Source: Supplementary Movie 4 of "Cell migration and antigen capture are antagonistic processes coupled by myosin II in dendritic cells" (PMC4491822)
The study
The authors film immature mouse bone-marrow-derived dendritic cells moving in narrow fibronectin-coated microchannels (5 × 5 µm section) that mimic confined tissue, and test what the motor protein myosin IIA and the MHC class II-associated invariant chain (Ii) do in migration and in uptake of extracellular material.

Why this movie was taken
To see myosin IIA at the cell front at high resolution in cells with Ii (Ii+/+, upper two strips) and without it (Ii−/−, lower two strips). Both carry myosin IIA-GFP knocked in. The channels appear to be filled with fluorescent 10 kDa dextran, as in the matching figure. Channels are not labelled: in each pair the upper strip is probably dextran (bright) and the lower strip myosin IIA-GFP in inverted grey (dark = more). Cell fronts face right. The thin vertical lines are not explained. Spinning disk, 60×, middle plane only, one image every 10 s, printed clock 0 to 390 s. Scale bar 5 µm.

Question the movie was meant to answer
How do myosin IIA and the dextran-filled vesicles at the cell front behave over time, and does this depend on Ii?

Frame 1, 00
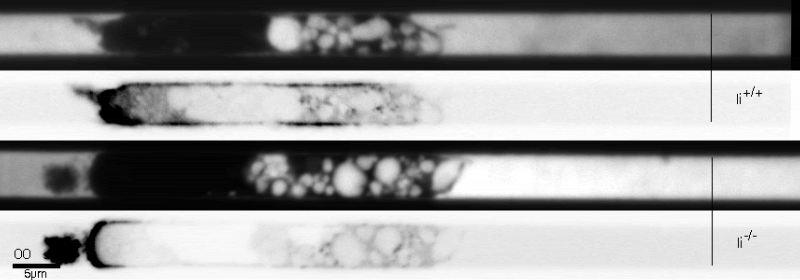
These immature dendritic cells nearly plug their channels and carry packed dextran-filled compartments in the front half, most likely macropinosomes, while the rest of the cell body, including the nucleus, excludes dextran. In macropinocytosis, actin-driven membrane ruffles close around extracellular fluid; the vesicles then move inward, fuse or shrink, and deliver antigen for processing onto MHC class II. Myosin IIA contracts actin and, in confined migrating cells generally, squeezes the rear forward. Ii, the MHC II chaperone, is known from earlier work to regulate myosin IIA in these cells, so the comparison asks whether Ii brings the motor to the front and what that does to uptake and movement.

Already, the Ii+/+ cell has myosin IIA at its rear, along its lateral cortex and in patches between the front vesicles. The Ii−/− cell concentrates it in a rear crescent, with little at the sides and only faint signal around the vesicles; the grey vesicle interiors may be dextran bleed-through. Its vesicles include several large ones, although the Ii+/+ cell also has a large one at the back of its cluster. The myosin-rich clump behind the Ii−/− cell is possibly a shed fragment. One frame cannot show speed, uptake rate or vesicle fate.

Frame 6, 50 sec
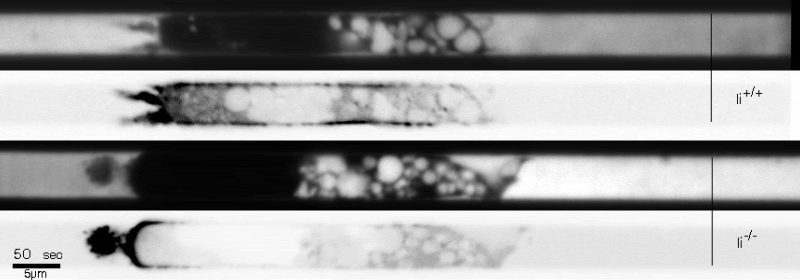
Both cells advance about 4 to 6 µm in 50 s, so on this scale losing Ii does not stop migration. The Ii+/+ front takes in fluid: ruffles open at the tip at about 30 s are replaced by 40 to 50 s by large, rounded dextran pockets outlined by faint myosin IIA, probably newly closed macropinosomes. Its large rear vesicle shrinks within 20 s and vanishes, by emptying, fusing or leaving the focal plane. Myosin IIA persists along the sides and between vesicles as the rear stretches into myosin-rich tails.

The Ii−/− cell keeps its myosin crescent while veil-like ruffles reshape its tip. Its two largest vesicle positions barely move along the channel, so the cell advances past them, shifting them rearward relative to the front.

The clump behind it is probably not shed: it swells into a myosin-rimmed bulb, shows a neck to the cell, then contracts and follows, suggesting a bleb-like tail.

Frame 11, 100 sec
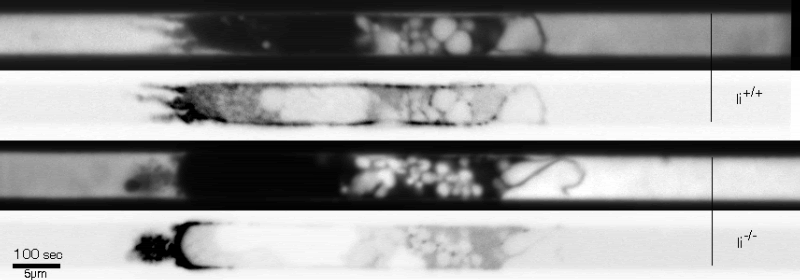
Both cells now reach forward with thin ruffles that probably sample fluid, but neither visibly completes uptake, while older compartments near the nucleus begin to empty. The Ii+/+ front sends out a sheet at 60 to 70 s that arches across most of the channel by 100 s, forming a dextran-filled cup that may not be sealed. Myosin IIA only faintly lines the cup, but is stronger at its base and between the vesicles, so the motor is more likely to act after membrane extension. The two large pockets seen earlier persist, falling behind the advancing tip. A large vesicle nearer the nucleus shrinks against one wall by 100 s.

The Ii−/− cell extends a longer, curling ruffle with barely detectable myosin. Its dextran-free tip cytoplasm does hold diffuse myosin at 60 to 80 s, so the front lacks enrichment rather than all motor. Its rear advances about 5 µm (Ii+/+ about 3 µm) while its main front barely moves, compressing the vesicle zone. Vesicles at the back of that zone apparently merge by 60 to 80 s, flatten along one wall, become as bright as the outside fluid and shrink by 100 s. This suggests exocytosis: in the same study's three-dimensional dendritic cell movie, vesicles here also brighten and vanish, which its legend attributes to exocytosis.

The tail bulb inflates again, peaking at 80 s, and collapses by 100 s. Rear contraction probably pumps dextran-free cytoplasm into it before its myosin-rich cortex contracts.

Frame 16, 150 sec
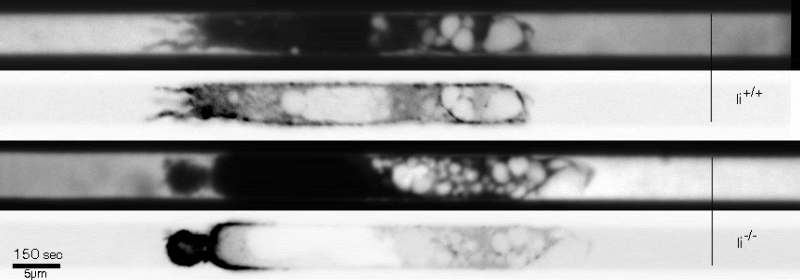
Both fronts now appear to turn ruffles into vesicles, but only the Ii+/+ cell strongly recruits myosin IIA around the uptake site. Its cup shortens and rounds up from about 110 s; the rim then strengthens, and by 140 to 150 s myosin IIA almost encircles the new pocket and the two older ones. This supports membrane extension first, contraction later, although sealing is not proven. The tip retreats about 1 µm while the rear advances 1 to 2 µm, so this cell shortens. The shrinking vesicle near the nucleus disappears by 110 s, just as dextran fills a gap between the neck and the same wall (110 to 140 s), so it probably emptied there by exocytosis. Myosin thickens on the opposite cortex, so local contraction may have helped peel the neck away before it largely refills the channel.

The Ii−/− ruffle folds back by 120 s and leaves several dextran pockets with only faint myosin, so uptake probably does not require strong front enrichment. Farther back, vesicles apparently merge into a large one. Its rear advances nearly 4 µm, and the tail bulb peaks again at 140 s, about 60 s after the last peak, then shrinks, its visible neck supporting continuity with the cell.

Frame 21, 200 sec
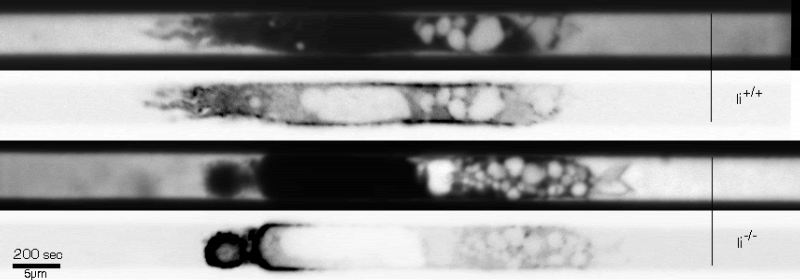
The Ii+/+ cell now switches from contracting around its captured fluid to pushing forward, and the new membrane emerges while myosin IIA still encloses the pockets, so loss of the motor there is not a precondition for protrusion. Until 170 s its tip stalls and slips back slightly as a myosin-rich cap builds around the front pocket. By 180 s a thin, dextran-filled arch with barely any myosin juts about 4 µm ahead of that cap, which is still strong. Dextran-free cytoplasm then fills the arch's base as the cap weakens, and by 200 s myosin speckles its rim and strengthens along the flanks. The largest pocket moves about 2 µm rearward as the nucleus approaches from behind, bringing uptake compartments deeper into the cell.

The Ii−/− cell advances more evenly, 4 to 5 µm at both ends, recycling ruffles without clear myosin recruitment. Its rear vesicles apparently merge by 180 to 190 s into one as bright as the outside fluid, which shrinks by 200 s, perhaps partly discharged to the outside or squeezed by the advancing nucleus. The tail bulb peaks again at 190 s, so its inflation repeats every 50 to 60 s; myosin thickens its thinned, gapped rim as it shrinks.

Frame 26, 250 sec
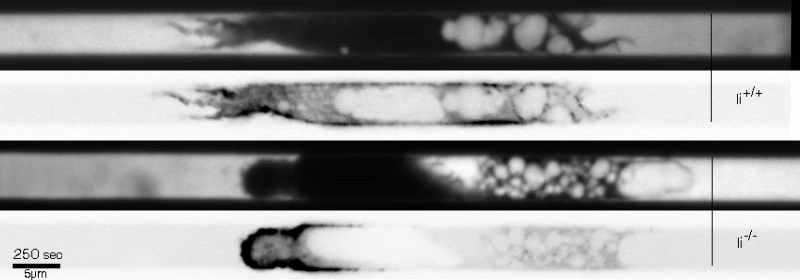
The Ii+/+ cell repeats its uptake sequence, strengthening the idea that myosin IIA follows membrane extension. Its arch rounds into a dextran pocket at 210 s, and speckled myosin then lines the pocket and its base while new ruffles reach ahead. A second pocket appears beside it at 240 s. The first pocket stays almost fixed along the channel as the nucleus advances 3 to 4 µm, so the older vesicles crowd between them and apparently fuse. The rear narrows away from one wall where cortical myosin thickens, suggesting local contraction.

The Ii−/− cell extends a cup about 7 µm long by 250 s with barely detectable myosin; it may still be open. Farther back, the bright merged vesicle ahead of the nucleus reshapes from 220 s into a wedge along one wall as the nuclear front tapers beside it. The wedge remains as bright as the outside fluid, so the vesicle has probably opened toward the wall, although a squeezed closed vesicle remains possible. The tail bulb, compact and myosin-dense at 210 to 230 s, reinflates through a broad neck, confirming cytoplasmic continuity with the cell.

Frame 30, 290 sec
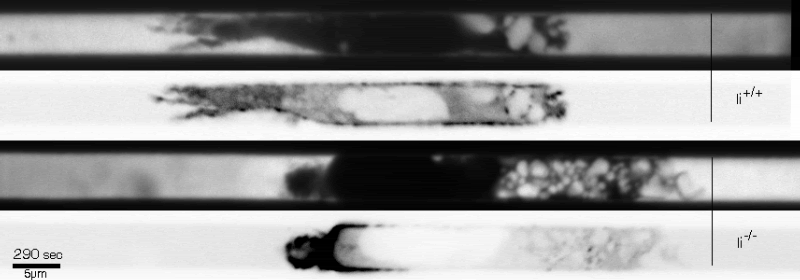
The Ii+/+ cell now pulls its front back, extending myosin IIA's apparent role here from lining pockets to retracting the leading edge. Myosin gathers in the ruffles by 260 to 270 s and forms a dense tip clump at 280 s as the front collapses, losing about 7 µm overall, mostly after 270 s. Contraction is the likely cause, though crowding of folded membrane could exaggerate the clump. The nucleus stays put and the rear gains no ground, so migration pauses. Front pockets persist, but those nearest the nucleus shrink and fade, by emptying or leaving focus, and myosin-containing cytoplasm fills the space.

The Ii−/− cell keeps moving: its rear advances about 4 µm and its vesicle-filled front about 3 µm. Its long cup breaks up into ragged ruffles by 270 s without leaving a comparable pocket, so that uptake attempt probably failed. Only fine myosin strands appear among the vesicles. The dextran wedge dims, thins to spots along one wall and disappears as the nuclear region broadens across the channel, as expected if the vesicle had discharged toward that wall. The tail bulb contracts into solid myosin by 270 to 280 s, then begins reopening.

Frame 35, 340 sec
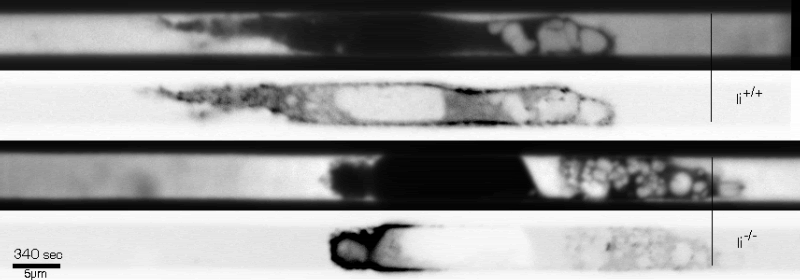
The Ii+/+ cell resumes protrusion as the myosin IIA clump at its tip weakens, which fits the idea that the motor alternates with membrane extension. The tip stays contracted until 300 s, with the clump fading but still present, then sends out a thin, myosin-poor cup about 5 µm within 10 s, too fast here to order the two changes. The cup rounds into a pocket by 320 to 330 s, a second forms ahead of it, and speckled myosin then lines both. The nucleus still does not advance, so the cell lengthens. Cortical myosin thickens behind the pockets as the cell narrows there by 340 s, probably another local contraction.

The Ii−/− cell advances about 5 µm at both ends. Its new cup rounds into a pocket by 310 to 320 s with only faint myosin; the pocket stays put as the tip passes it. Ahead of the nucleus, another bright dextran compartment grows from 300 s and nearly spans the channel by 330 s, apparently as rear vesicles merge. It too becomes as bright as the outside fluid, so it may be opening to the wall, although a large closed vesicle remains possible. The tail bulb peaks at 300 to 310 s, contracts, then reopens, continuing its rhythm.

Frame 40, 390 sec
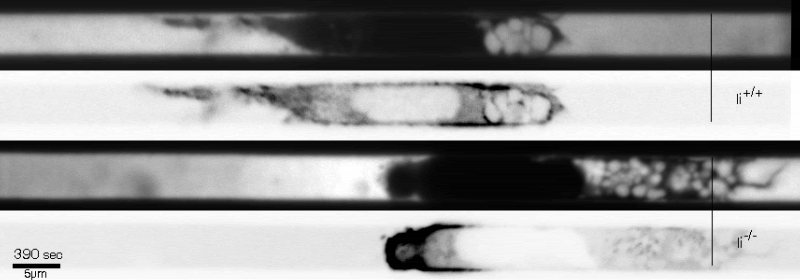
The Ii+/+ cell enters a second major front retraction, again coupling myosin IIA enrichment at the tip with shortening. Its front retreats about 5 µm, mostly after 350 s. Myosin forms a dense tip cap at 360 to 380 s and thins there by 390 s, remaining along the flanks and between or around the pockets. The nucleus still advances 1 to 2 µm, so the vesicles are packed into a shorter front. Several pockets survive, so retraction need not empty them.

The Ii−/− cell advances 5 to 6 µm at its rear and nuclear front while successive long, curling ruffles carry little myosin. The dextran compartment ahead of the nucleus narrows to a wedge by 350 s, then to a strip along one wall that is almost gone by 380 s. Merging, brightening and flattening against the wall now repeat the earlier sequence, favouring exocytosis of old macropinosomes into wall-side fluid, although no membrane marker shows the opening. The tail bulb contracts at 360 s and reopens by 370 to 380 s, cycling slightly faster than before.

This pair therefore links Ii to intermittent front contraction and interrupted migration; uptake-like ruffling continues without Ii. One cell each cannot establish cause.

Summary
Confined immature dendritic cells extend actin-driven ruffles that can round up around fluid, building a front cluster of dextran-filled macropinosomes ahead of the nucleus. Myosin IIA contracts the cortex, and its position differs between these cells.

In the Ii+/+ cell, the motor lies at the rear, flanks and between vesicles. Thin, myosin-poor cups protrude (60-100, 180, 310 s) and round into pockets. Speckled myosin then lines these pockets, markedly at 140-170 s. Dense tip myosin accompanies front collapse at about 280 s and 360-380 s. The front's net gain of about 12 µm is complete by 200 s. The nucleus moves about 20 µm, pausing at 250-340 s, and crowds the vesicles.

The Ii−/− cell keeps a strong rear myosin crescent and only faint, mostly diffuse front signal. It ruffles continually, apparently forms pockets (120, 310-320 s) and sometimes fails (270 s). Its rear advances about 35 µm in 390 s without a prolonged pause, while a myosin-rich tail bulb swells and contracts repeatedly. Its oldest vesicles repeatedly merge beside the nucleus, brighten and vanish along the wall, probably by exocytosis.

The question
The movie answers partly. With Ii, front myosin IIA comes and goes: it is low in new cups (100, 180 s), gathers around pockets (140-170 s) and peaks during retraction (280, 360-380 s). The share of displayed non-nuclear myosin signal ahead of the nucleus ranges from about 27 to 46%. Without Ii, it stays at roughly 18 to 27%, a rough estimate because the rear is saturated and dextran probably bleeds through. The bright rear crescent makes simple lack of GFP an unlikely explanation. The study's low-magnification movie shows the same contrast in another pair: the Ii+/+ cell stalls and slips back when its front is myosin-rich, whereas the Ii−/− cell stays rear-rich and advances steadily. Ii+/+ pockets become large and few; Ii−/− vesicles remain numerous, but some also grow large or apparently fuse. Dependence of front myosin on Ii is therefore well illustrated, but not established from so few cells. Uptake rate and sealing remain unresolved in a single plane, and vesicle fate is only suggested.

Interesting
1. The Ii−/− tail bulb inflates about every 50-60 s (20, 80, 140, 190, 240-250, 300 s), then faster (340, 370-380 s), and its cortex thickens as it shrinks. This suggests a pressure-driven bleb cycle with delayed myosin recruitment; in blebs generally, expansion lasts 10-30 s and cortical retraction 1-2 min [PMC4632591], so this bulb retracts faster. I am confident of the repetition, less so of the cause. Test: image membrane, actin and myosin together, and inhibit ROCK.

2. The Ii+/+ tail tips hardly move after about 100 s while the body narrows into long myosin-bearing strands. Persistent adhesion or weakened rear contraction could slow this cell, independently of front retraction. Confidence is moderate. Test: remove fibronectin or cut the tail by laser, then measure recoil and speed.

3. Compartments ahead of the Ii−/− nucleus merge, become as bright as the outside fluid, flatten along the wall and vanish (60-110, 180-280, 300-380 s). An Ii+/+ vesicle also disappears at 100-110 s just as a fluid gap opens at the same wall. Old macropinosomes may therefore return fluid to the outside, and without Ii fewer may go on to antigen processing. Confidence is moderate for exocytosis, low for an Ii effect. Test: follow a membrane dye with a brief dextran pulse, and count vesicles reaching lysosomes.

